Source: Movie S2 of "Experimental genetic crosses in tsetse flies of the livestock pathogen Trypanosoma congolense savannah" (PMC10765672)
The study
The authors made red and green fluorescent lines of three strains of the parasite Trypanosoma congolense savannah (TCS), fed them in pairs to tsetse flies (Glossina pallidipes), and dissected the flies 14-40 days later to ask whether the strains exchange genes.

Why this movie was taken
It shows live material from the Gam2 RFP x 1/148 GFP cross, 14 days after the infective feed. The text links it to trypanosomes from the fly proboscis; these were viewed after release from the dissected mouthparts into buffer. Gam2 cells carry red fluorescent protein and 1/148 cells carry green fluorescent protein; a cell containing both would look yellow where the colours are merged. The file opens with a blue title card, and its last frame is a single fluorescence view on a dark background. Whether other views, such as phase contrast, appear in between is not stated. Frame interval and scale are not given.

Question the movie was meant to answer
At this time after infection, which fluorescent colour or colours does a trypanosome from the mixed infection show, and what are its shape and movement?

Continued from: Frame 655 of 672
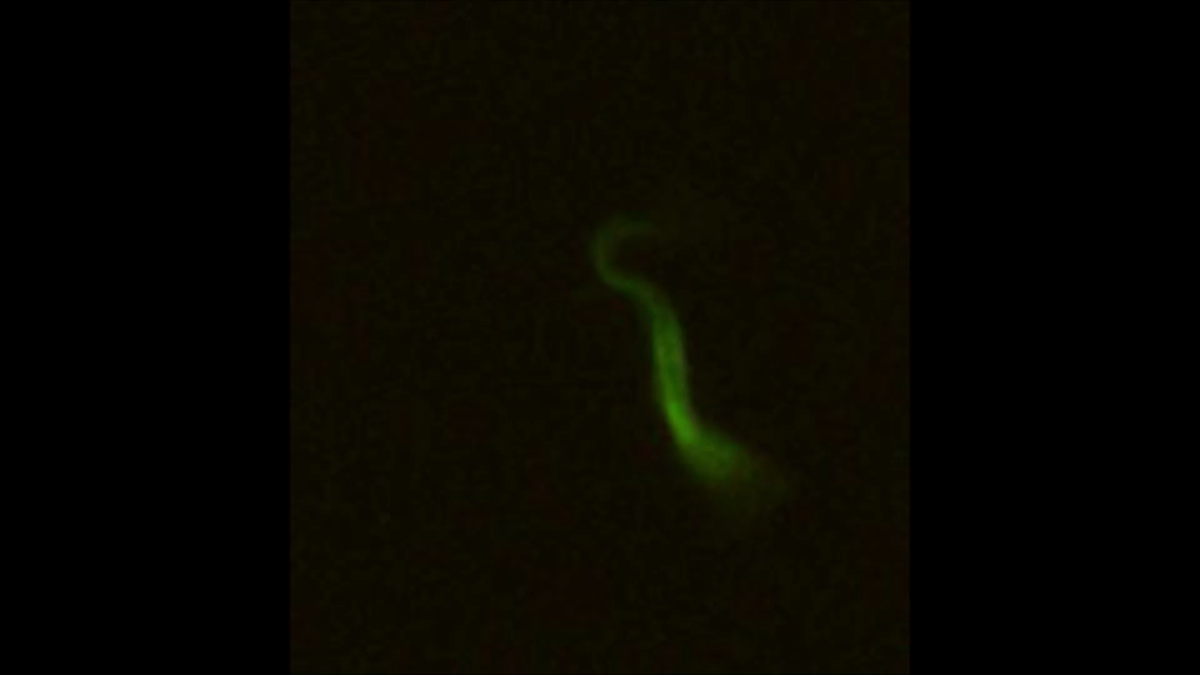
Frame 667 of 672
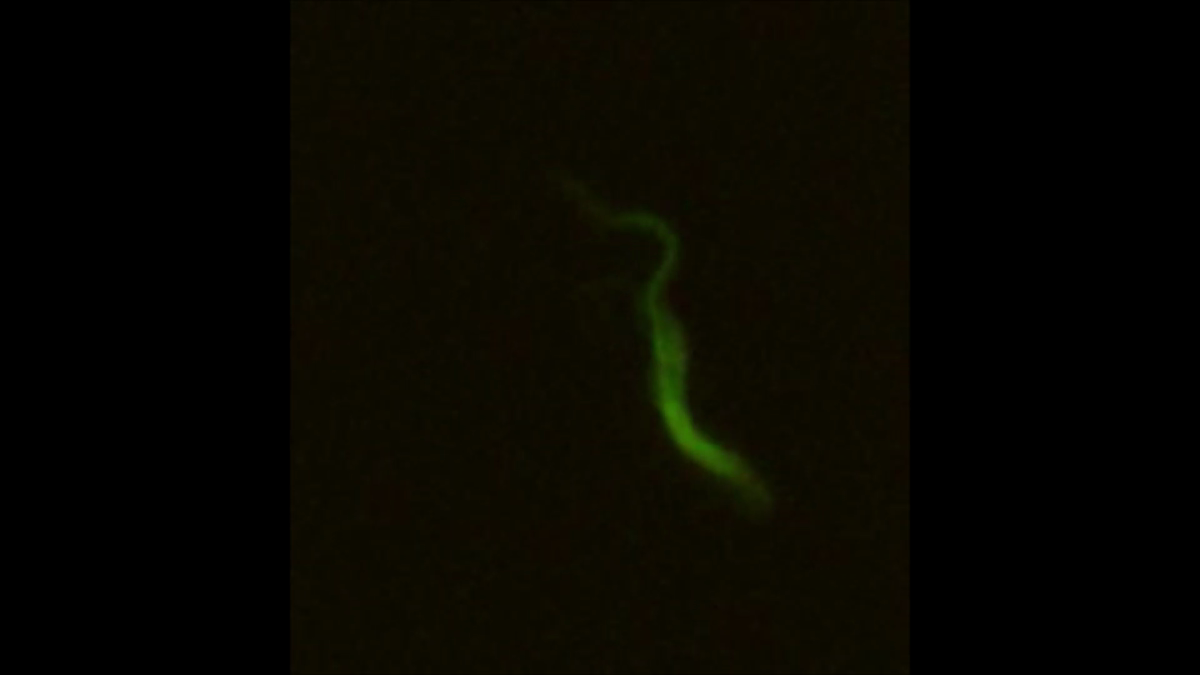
The parasite is still beating in place as the movie nears its end. Its front end quickly uncurls from the hook into a reaching S-shape, then changes less: the bend nearest the thick body widens while the tip straightens. Opposing curves fit active flagellar waves, but the sampling cannot give their direction. The rear settles into a single sharp taper, supporting a swing rather than two splayed ends.

The side thread is faintly visible again at the junction, separate from the main end, as a second flagellum would be, and the junction still lies where it has been throughout, as if held there.

GFP and RFP both run from the rear through the paired strands into the slender end. RFP makes up a slightly larger share toward the rear tip, now that this end is sharper, which a simple copy of the GFP signal would not show, though channel misalignment is not fully excluded. The movie is therefore best explained by both proteins throughout one doubled structure. A dividing hybrid fits the paired strands and second flagellum well; a fused pair sharing cytoplasm is not excluded, and two parental cells with one reporter each fit poorly.

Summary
*Trypanosoma congolense* swims by beating a flagellum attached along its body. From other work, parasites from the midgut move forward to the proboscis and attach there, so strains taken up together can meet. Each parent makes one reporter, so both proteins in one cell would indicate genetic exchange or cell fusion.

After the title card, frames 91-473, probably phase contrast, show one live trypanosome-like structure. Its slender, probably anterior end switches between hooks and S-bends, while the thick, double-looking rear swings back and forth. Both move about a junction that stays put against the debris, and the cell makes no forward progress. A side thread leaves this junction, probably a second flagellum's free tip.

GFP is shown alone (481-563), then RFP alone (565-629), then both together (631-671). Each runs from the rear into the slender end, and both occupy the paired strands. Brightness changes in steps between images, so it reflects exposure and focus, not new protein. Beating continues to frame 667.

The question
The trypanosome shows both reporters. GFP (487-559) and RFP (565-625) give bodies of similar outline and width, and in the combined views RFP follows GFP along the whole body. In the RFP view both strands are filled (601-619), and both margins carry both signals at 655-667. By contrast, the same study's Movie S4 shows a touching pair of single-reporter cells, with RFP and GFP in different parts of the pair. Side-by-side parental cells therefore fit poorly here. Some spillover and misalignment remain possible, because exposures differ between movies and this one has no single-reporter cell.

The shape is long, thick and doubled behind and slender in front, beating vigorously in place. Whether it is a dividing hybrid or a recently fused cell is unresolved, and colour alone cannot tell.

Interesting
1. A shorter strand lies along the longer body, from the junction back to the mid-body bend (349-397; RFP, 601-619), with a second thread at the junction. From other work, *T. congolense* settling in the proboscis divides unequally, producing a small daughter tethered at the mother's centre by its free flagellum (PMC5957336). A dual-reporter cell doing this is my preferred reading, with moderate confidence. Staining nuclei, kinetoplasts and flagella would test it; bleaching GFP in one strand would show whether cytoplasm is shared.

2. GFP looks stronger than RFP in most combined images, but at 631 the two are near equal, and the next image differs nearly fourfold with little change of pose. The movie therefore says nothing about relative amounts. Calibrated imaging with single-reporter controls, then cloning and genotyping of dual-reporter cells, would help.

3. The front beats strongly, yet the cell does not progress, and both ends swing about the fixed junction. The cell is probably held to the glass there: in other work, *T. congolense* from the proventriculus can stick to glass by its mid-flagellum while the front tip moves (PMC5957336). I am confident of the pivot, less so of the attachment. High-speed imaging on non-stick surfaces, or a gentle flow, would separate attachment from drag or poor coordination.

